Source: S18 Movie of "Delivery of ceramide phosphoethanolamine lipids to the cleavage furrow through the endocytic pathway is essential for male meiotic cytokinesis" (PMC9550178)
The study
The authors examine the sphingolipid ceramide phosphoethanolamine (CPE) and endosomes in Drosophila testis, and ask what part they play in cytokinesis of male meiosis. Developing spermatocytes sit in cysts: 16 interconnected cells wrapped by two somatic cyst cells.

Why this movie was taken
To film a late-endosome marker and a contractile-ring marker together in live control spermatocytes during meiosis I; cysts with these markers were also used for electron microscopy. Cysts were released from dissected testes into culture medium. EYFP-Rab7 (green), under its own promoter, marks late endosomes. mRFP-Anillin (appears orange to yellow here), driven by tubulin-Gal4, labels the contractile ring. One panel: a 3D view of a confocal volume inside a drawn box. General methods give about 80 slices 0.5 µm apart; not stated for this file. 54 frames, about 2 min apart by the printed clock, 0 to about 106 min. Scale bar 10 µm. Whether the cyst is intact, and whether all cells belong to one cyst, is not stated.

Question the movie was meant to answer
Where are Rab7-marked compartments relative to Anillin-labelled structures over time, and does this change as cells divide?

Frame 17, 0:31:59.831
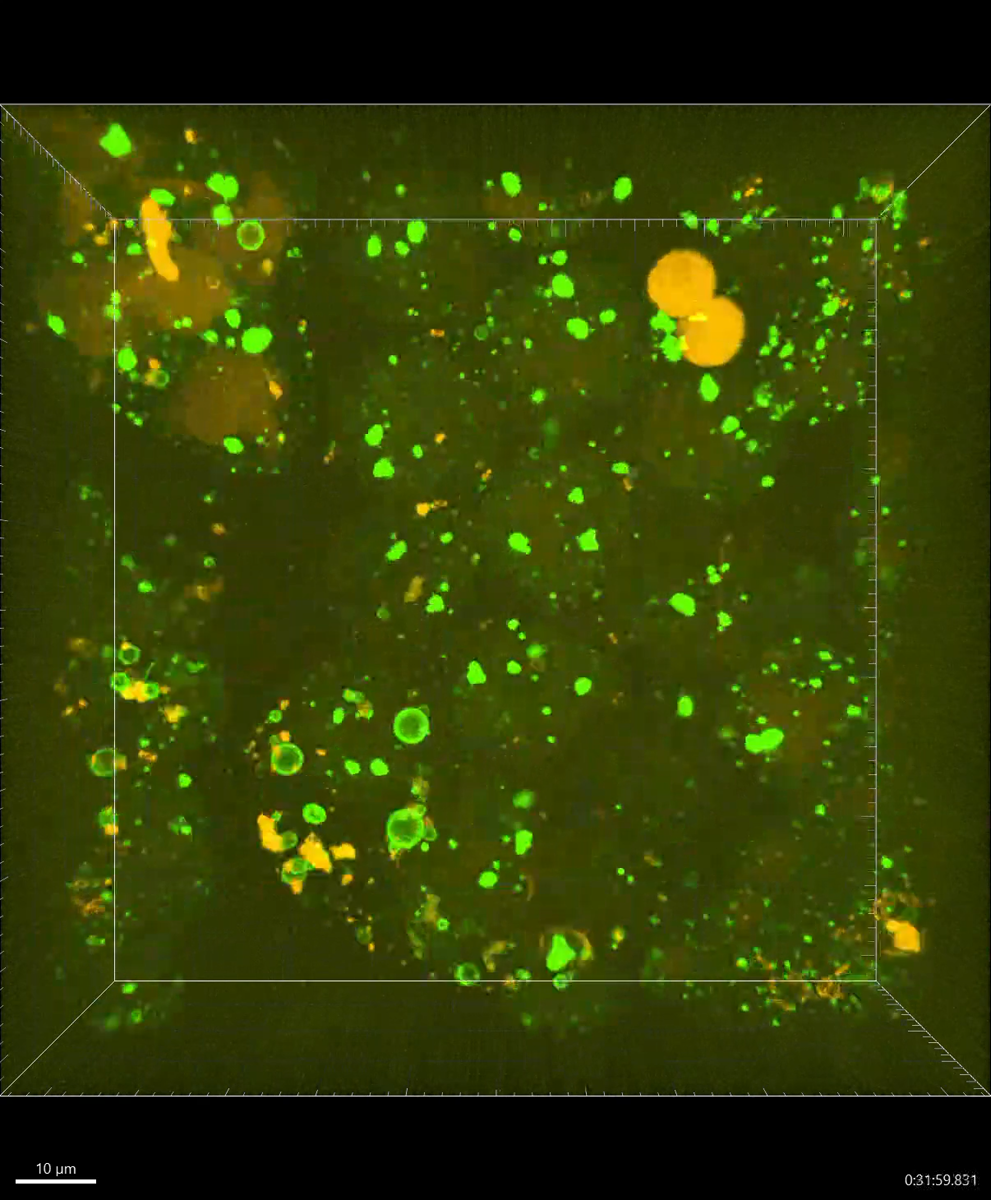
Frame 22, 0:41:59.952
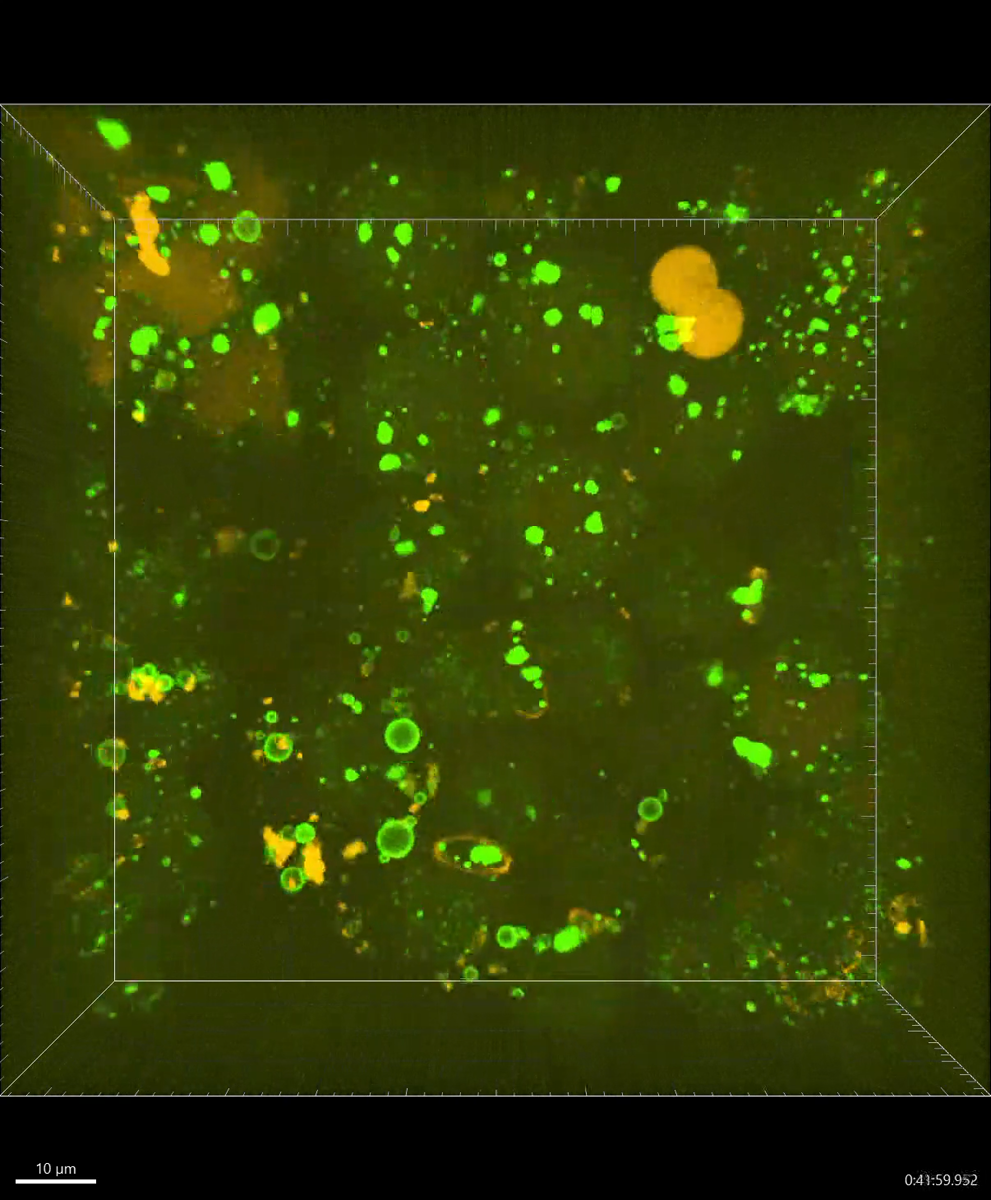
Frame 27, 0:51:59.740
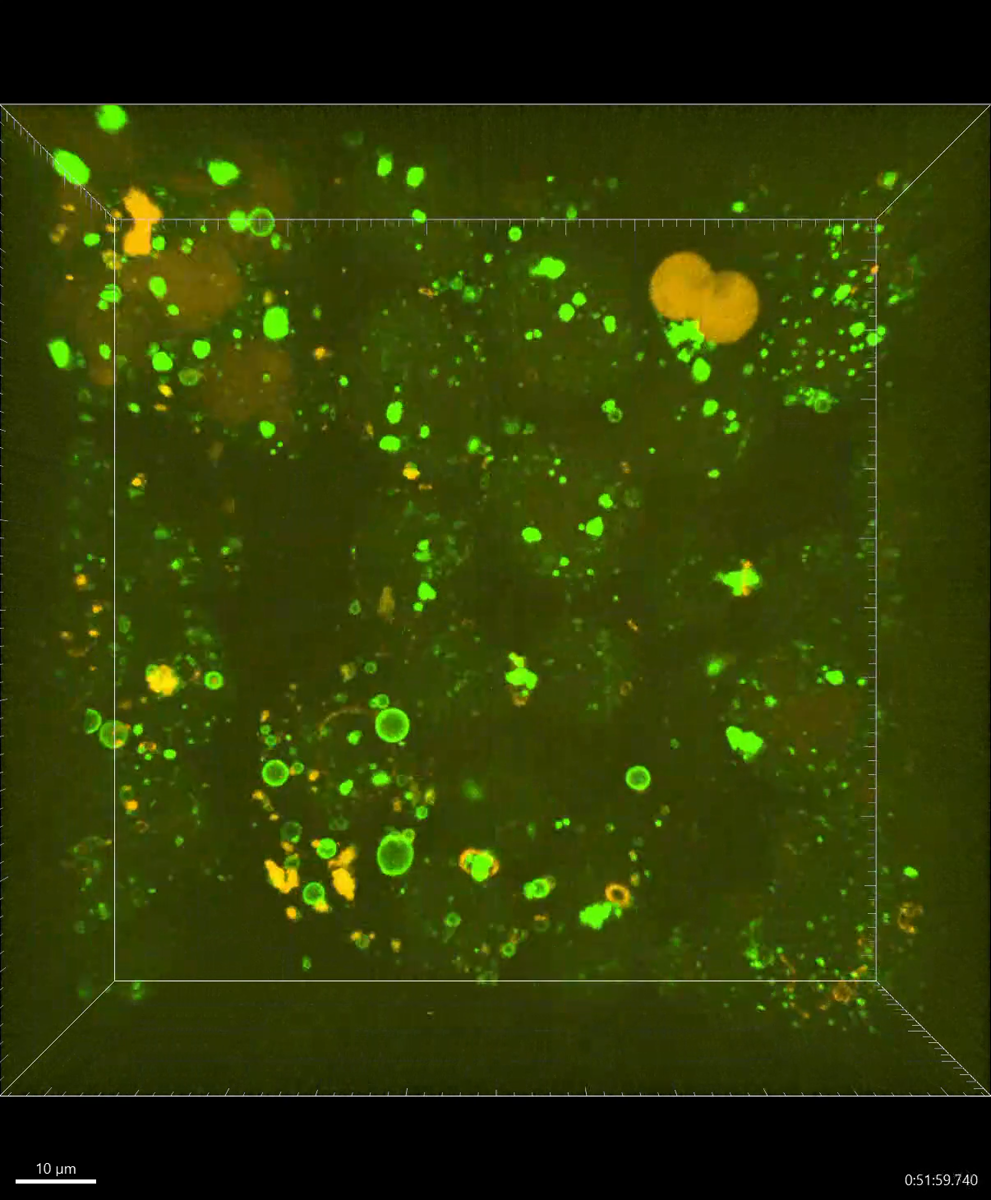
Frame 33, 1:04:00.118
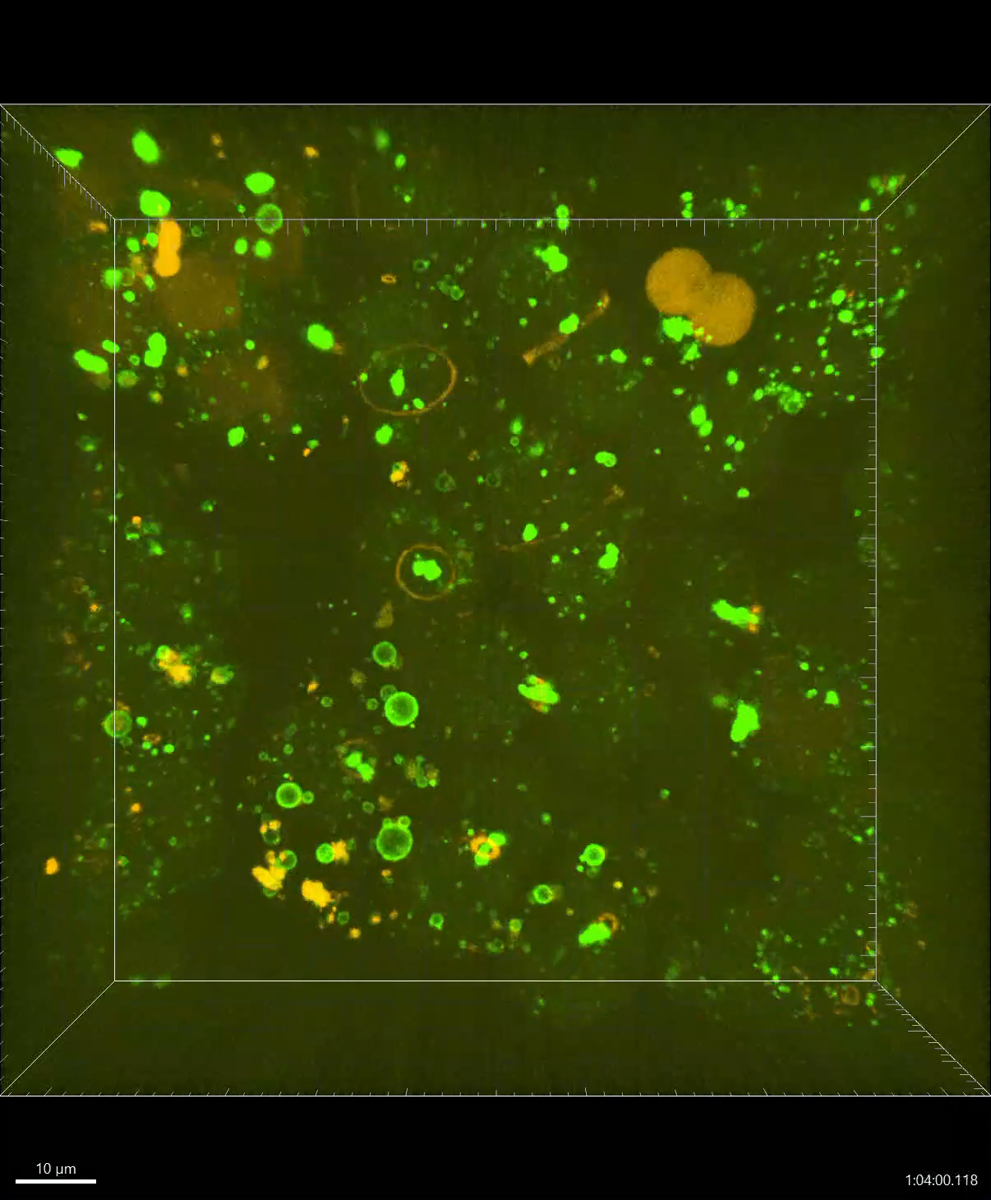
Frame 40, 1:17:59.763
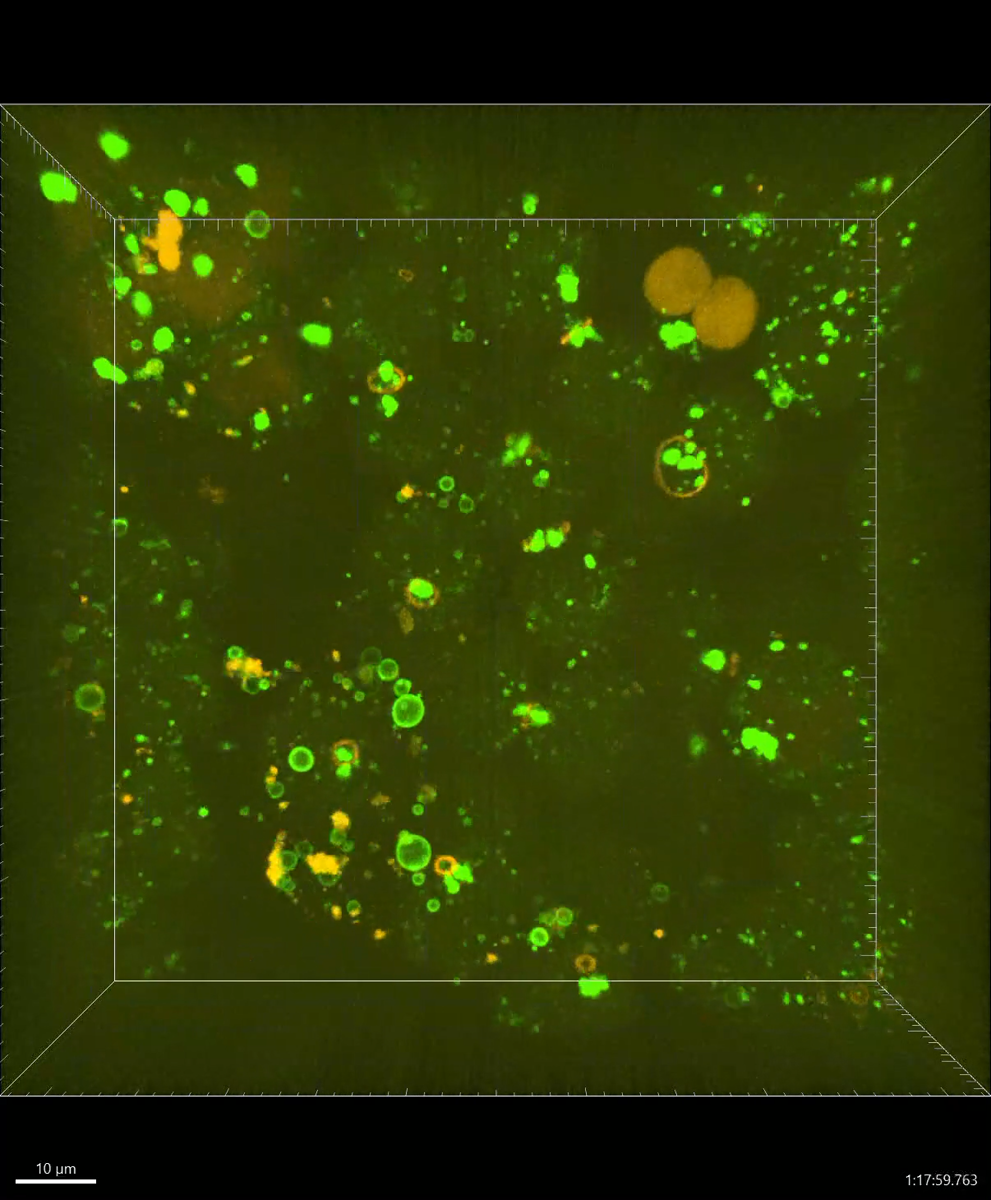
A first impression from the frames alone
Late endosomes take the centre of the division plane while the Anillin ring is still wide open. Frames: in the cell with the round ring, Rab7 bodies form a loose vertical file when Anillin is only a faint one-sided arc (28-29). They become a compact central cluster by 31-33, with a clear gap still separating them from the rim. In the wide ring, a Rab7 body near the lower rim at 32 lies near mid-opening by 33-34, a shift of roughly 3 µm in one or two intervals while the ring is still over 10 µm across. Knowledge: central-spindle microtubules cross this region and can carry endosomes. Inference: squeezing by the furrow cannot easily explain central gathering before the rim reaches the endosomes. Directed transport or capture at the midzone is more likely, which would put endosomes in place to supply the furrow before ingression. Projection hides depth.

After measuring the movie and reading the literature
Some endosomes gather before the ring touches them
In one of three dividing fly sperm-precursor cells, late endosomes drew together before a full contractile ring was visible. In a mutant whose rings barely close, endosomes drew together more than the ring closed in two cells by both measures used, but not in every cell.

The mechanism in the first reader's claim, transport or capture at the spindle midzone, cannot be tested here: no opened movie combines Rab7 with a spindle marker, and the original stacks are not available.

When a fly spermatocyte divides, late endosomes end up at the cleavage furrow. The claim was that they take the centre while the ring is wide open. That is clean in one of three control rings. In the round-ring cell, two large Rab7 bodies approach from about 6.7 to 4 µm before a full Anillin ring can be fitted, and a 1-3 µm gap to the rim remains over frames 30-34. After that, group and ring shrink in proportion. In the tilted ring, one body jumps from 0.72 to 0.20 of the radius, but along the foreshortened direction, so the motion may be axial; two others move in with the rim. A third ring holds both kinds and shows no relative centring.

The control cells alone therefore do not exclude compaction by the furrow. In one side-on cell of S11, the endosome row is on the equator early, but it shortens as a furrow wedge advances.

The cpes mutant, whose rings stall wide, is the most useful test. By spread, two of four rings show halving with only 10-19% ring closure. By automatic linking of individual bodies, pair distance fell more than ring radius in five of six measurable rings, and not in one non-dividing window (x0.97). Against this, ring M shows no clustering relative to the ring, ring B gives conflicting answers, only 3-4 bodies per ring survive linking, merges bias distances down, and the clusters measured in L and R sit off-centre. Clustering beyond ring closure is thus seen in some mutant cells, not shown for all, and it is not a centring rule. That the endosomes follow the central spindle, which detaches from the ring in this mutant (Fig 4), is inference.

The source paper already reports Rab7 endosomes at the furrow, shows central and docked ones in one open ring (Figs 6-8), and states that the mutant still localises them. S11 Fig adds only sample processing. Gathering of Sara endosomes on the central spindle by Klp98A is known in another fly cell (PMC5467175). What is left is modest: timing in one control cell and ring-independent clustering in some mutant cells. Tracking Rab7 with Feo in the original stacks, in control and cpes cells, would decide it.

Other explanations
1. Furrow-driven compaction of cytoplasm and spindle without contact. For: flat normalised spread in A (30-34) and C; in S11 the row shortens (sd 2.9 to 1.2 µm, frames 28-42) while a furrow wedge advances; mutant ring M. Against: pre-ring approach in A; L and R in S21. Probability 0.25 as main cause in controls.

2. Projection or axial motion. For: the B step is along the foreshortened axis and clumps lie on both sides of its ring at 39-43. Against: single slices in Fig 7E,G show Rab7 mid-ring. Probability 0.1 overall, about 0.5 for the B step.

3. Homotypic clumping or fusion unrelated to the plane. For: off-centre mutant clusters, bodies merge. Against: clusters lie on the plane in Fig 6A,H and S11; one non-dividing window did not contract (x0.97), though one window is thin evidence. Probability 0.15.

4. Drift or rotation. Ring-frame coordinates and pair distances remove in-plane drift; rotation out of plane is not excluded. Probability about 0.05.

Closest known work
Nearest outside paper opened: PMC5467175 (passages). In fly sensory organ precursors, Sara endosomes go to the central spindle via kinesin Klp98A and later leave. Same: endosomes gather on the central spindle of a dividing fly cell. Differs: Sara/Rab5 endosomes; Rab7 ones are not all recruited unless Sara is overexpressed.

Source, PMC9550178 (passages and figures): same cells; Rab7 at the furrow, central in an open ring, and localised in the cpes mutant. Left as new: timing relative to the ring in 1 control cell, and clustering greater than ring closure in a minority-to-majority of mutant rings depending on the measure.

PMC8870657 (opened): review; interior and peripheral central-spindle microtubules coalesce as the furrow ingresses; no late endosomes in the passages returned.

Listing only, not opened: PMC4006750 (GOLPH3 and Rab11 at the cleavage site); PMC11050551 (COPII foci go to asters and poles, not the furrow).

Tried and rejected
- Faster centring than ring closure after the full control ring appears: rejected, normalised spread flat in A and C.
- S11 as gathering with no furrow (orange edges 95 to 92 px, frames 28-42): rejected; the orange is surrounding label and a furrow wedge is visible in the green background.
- Universal mutant clustering: rejected, ring M goes the other way and ring B depends on the measure.
- Unstable ellipse fits for A 28-29 and C 35-36 dropped; mutant B 15-17 no fit; rings E and LB fewer than 3 tracks, three control windows unusable.
- x-spread in A before frame 24 may include neighbouring cells and was not used. Checks returned no output and were redone as 16 and 36.

